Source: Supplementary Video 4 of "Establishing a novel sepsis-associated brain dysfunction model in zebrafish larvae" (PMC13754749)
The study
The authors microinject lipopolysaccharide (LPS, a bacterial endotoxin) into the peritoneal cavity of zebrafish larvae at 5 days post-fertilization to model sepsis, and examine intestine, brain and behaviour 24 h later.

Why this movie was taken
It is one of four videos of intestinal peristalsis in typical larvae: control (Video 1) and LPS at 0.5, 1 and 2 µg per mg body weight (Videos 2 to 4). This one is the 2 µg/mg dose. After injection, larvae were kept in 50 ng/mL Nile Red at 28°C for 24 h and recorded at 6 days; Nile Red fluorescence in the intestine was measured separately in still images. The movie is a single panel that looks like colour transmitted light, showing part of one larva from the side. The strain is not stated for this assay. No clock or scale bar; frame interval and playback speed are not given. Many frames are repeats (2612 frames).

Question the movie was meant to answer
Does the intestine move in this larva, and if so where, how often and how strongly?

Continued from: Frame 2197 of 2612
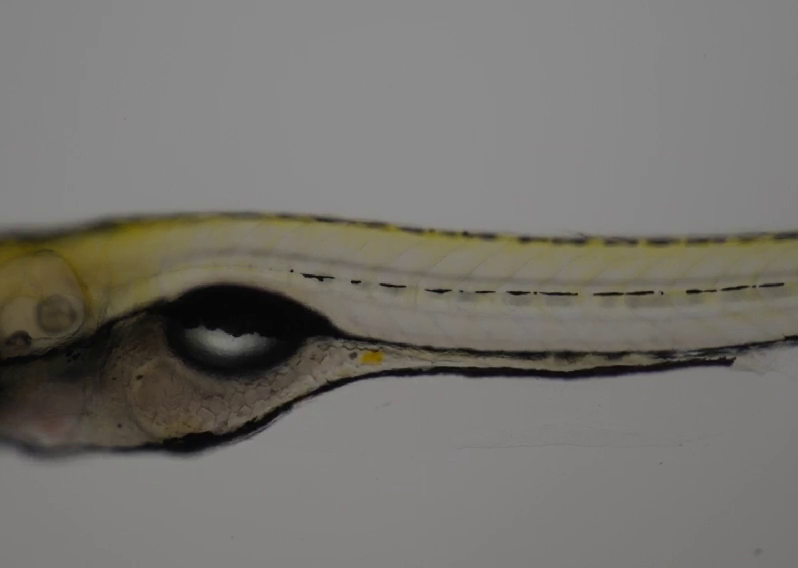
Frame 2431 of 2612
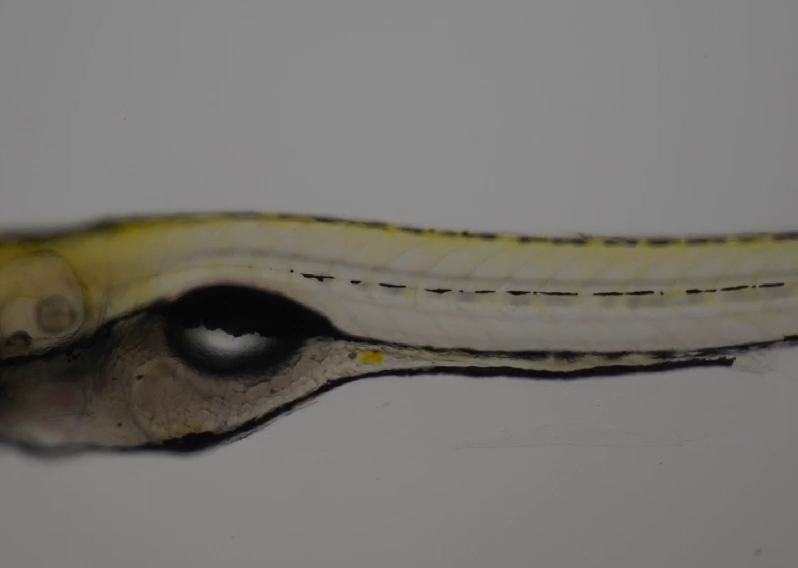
The second contraction ring reaches the intestinal bulb, and a third then starts behind it. The bowed rear ventral margin flattens from its tailward end forward as the drawn-up stretch moves through it, and the dent reaches the bulb's rear wall before the middle of the interval. The margin is then nearly straight until the taper beneath the coloured mass draws up again toward the end. This orderly sequence makes circular muscle contracting in turn more likely than a focus change or simple emptying of the bulb. The cobbled folds rearrange as it passes.

The mass and the small round body swing only weakly, slightly headward at first and back by the end, by about a seventh of the mass's length. Their headward limit again falls about 310 movie frames after the previous one, so the mid-gut slide and the bulb wave appear to share one rhythm even though the slide has become faint. A common pacemaker, or enteric neurons linking the two muscle layers, could explain that.

The hindward margin barely changes. At this dose the bulb still cycles, probably mixing its contents, but tailward propulsion remains unproven.

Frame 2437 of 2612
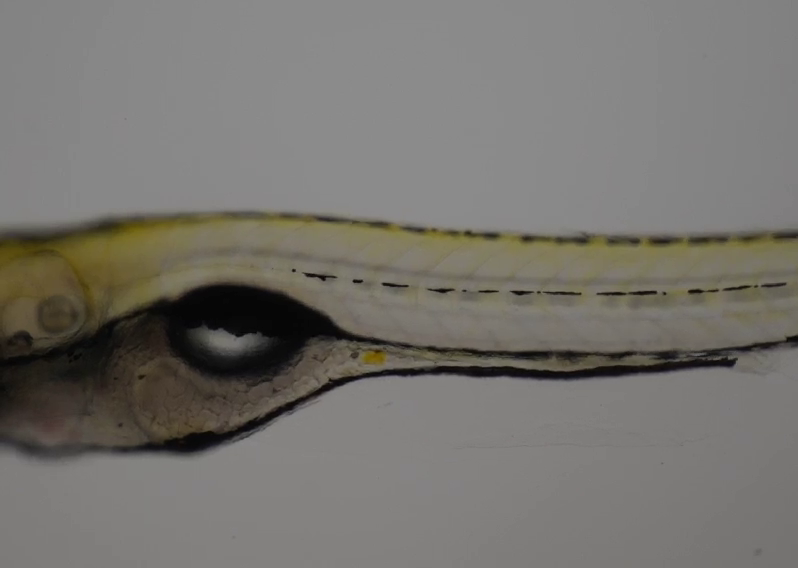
The larva probably makes a brief axial-muscle movement here, with no new gut contraction. Within a few frames the lateral melanophores along the trunk slip slightly tailward, and the swim bladder and otolith follow by less. The trunk therefore lengthens or straightens a little behind the head: the displacement is smallest at the ear and about twice as large at mid-trunk. That fits slight unbending of the body axis as skeletal muscle contracts or relaxes, whereas gut muscle would hardly pull the whole trunk. Similar brief tailward jerks have come and gone earlier, so this is probably recurring body movement. Passive drag by the surrounding medium remains possible.

The coloured mass and the small round body travel tailward by about as much as the neighbouring trunk, so this is not transport or another mid-gut excursion. The rear bulb margin remains nearly straight, and the hindward gut keeps its shallow curve as it is carried along.

The pale patch in the blood-filled region ahead of the liver becomes less distinct, consistent with continued heartbeat, though body movement could contribute.

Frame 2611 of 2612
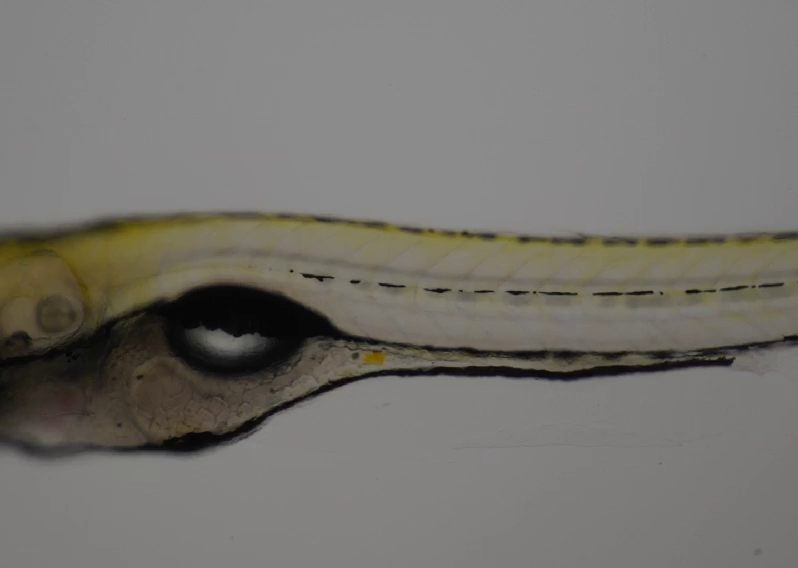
The third headward ring runs into the bulb while the hindward gut tightens again as the movie closes. The drawn-up stretch of ventral margin moves from the taper onto the bulb's rear wall and deepens, which is why that margin no longer looks straight. This repeats the two previous rings and fits circular muscle contracting in sequence.

Behind the taper, the smooth ventral curve gains a clearer bulge about midway to the vent, close to the first contraction, and the bulge edges tailward. Circular muscle headward of it could be squeezing contents into it, though longitudinal shortening would look similar.

The trunk melanophores spring back headward early and then nearly hold, as expected after a brief axial twitch. The coloured mass first recoils with them, then creeps tailward, ending near its starting place but slightly closer to the vent relative to the trunk. The tint ahead of the liver keeps varying, consistent with heartbeat.

Overall, this larva retains rhythmic headward waves into the bulb and slower, weaker tailward activity behind at 2 µg/mg LPS, but nothing is seen being carried to the vent. Without a time scale, neither its rate nor any LPS effect can be judged.

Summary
In zebrafish larvae, weak constrictions travel tailward along the gut with or without food, possibly paced by interstitial cells of Cajal (PMC8821699). Here the hindward gut tightened locally by frame 253 and relaxed by 583, while a low bulge crept tailward from behind the taper to mid-hind-gut over frames 250–860. The mid-intestine then swung along its axis: the coloured mass and the small round body beside it reached headward limits near 970, 1300 and 1610, with clear tailward returns between, and weaker limits near 1950 and 2260. Three clear rings of contraction then ran headward from the taper into the rear bulb (about 1700–1870, 2015–2305 and 2375–2611), each probably circular muscle tightening in sequence. The pair ends about a third of the mass's length tailward of its frame 1 position relative to the trunk, but never enters the narrow hindward gut. Brief trunk jerks recurred, and the blood tint ahead of the liver kept alternating, as a beating heart would make it.

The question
The movie answers partly. The intestine moves in this larva, in three regions: mid-intestine (583–1801 most clearly), taper and rear bulb (headward rings from about 1700, fainter before), and hindward gut (1–860, 2437–2611). Slides and rings share one rhythm, repeating about every 310–360 movie frames, or roughly 50–60 distinct images; without a frame interval this gives no true frequency. The largest swing moves the mass by about its own length; later swings fall to about a seventh. The rings dent the margin only slightly. Propulsion to the vent is not shown. The study's control larva (Video 1) shows the same pattern, headward waves in the bulb and a tailward-moving bulge behind, so the basic motor pattern appears preserved. One larva per dose, and copied frames that differ between files, cannot reveal an LPS effect on rate or strength.

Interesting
1. The mass and small body keep nearly constant spacing through every swing. In the first slide (583–970), lining folds and tissue behind moved with them; in the large return (1300–1475), neighbours moved a third as far or less. Wall-attached tissue and a cohesive luminal plug both remain possible. Labelled muscle wall with fluorescent luminal beads would separate them.

2. Axial slides weaken after 1801 while headward rings continue and deepen toward the bulb, yet the timing stays shared. Confidence in the rhythm is good, in its cause low: longitudinal and circular muscle may answer one pacemaker with changing strength. Calcium imaging of both layers with enteric neurons, across LPS doses, could test whether coupling or drive changes.

3. The blood-filled region changes between successive images throughout, far more than trunk or liver, so heartbeat is very likely. Sampling is too sparse for a rate. High-speed imaging of a heart-reporter line at each dose could test whether cardiac output, and thus gut perfusion, accompanies altered motility.

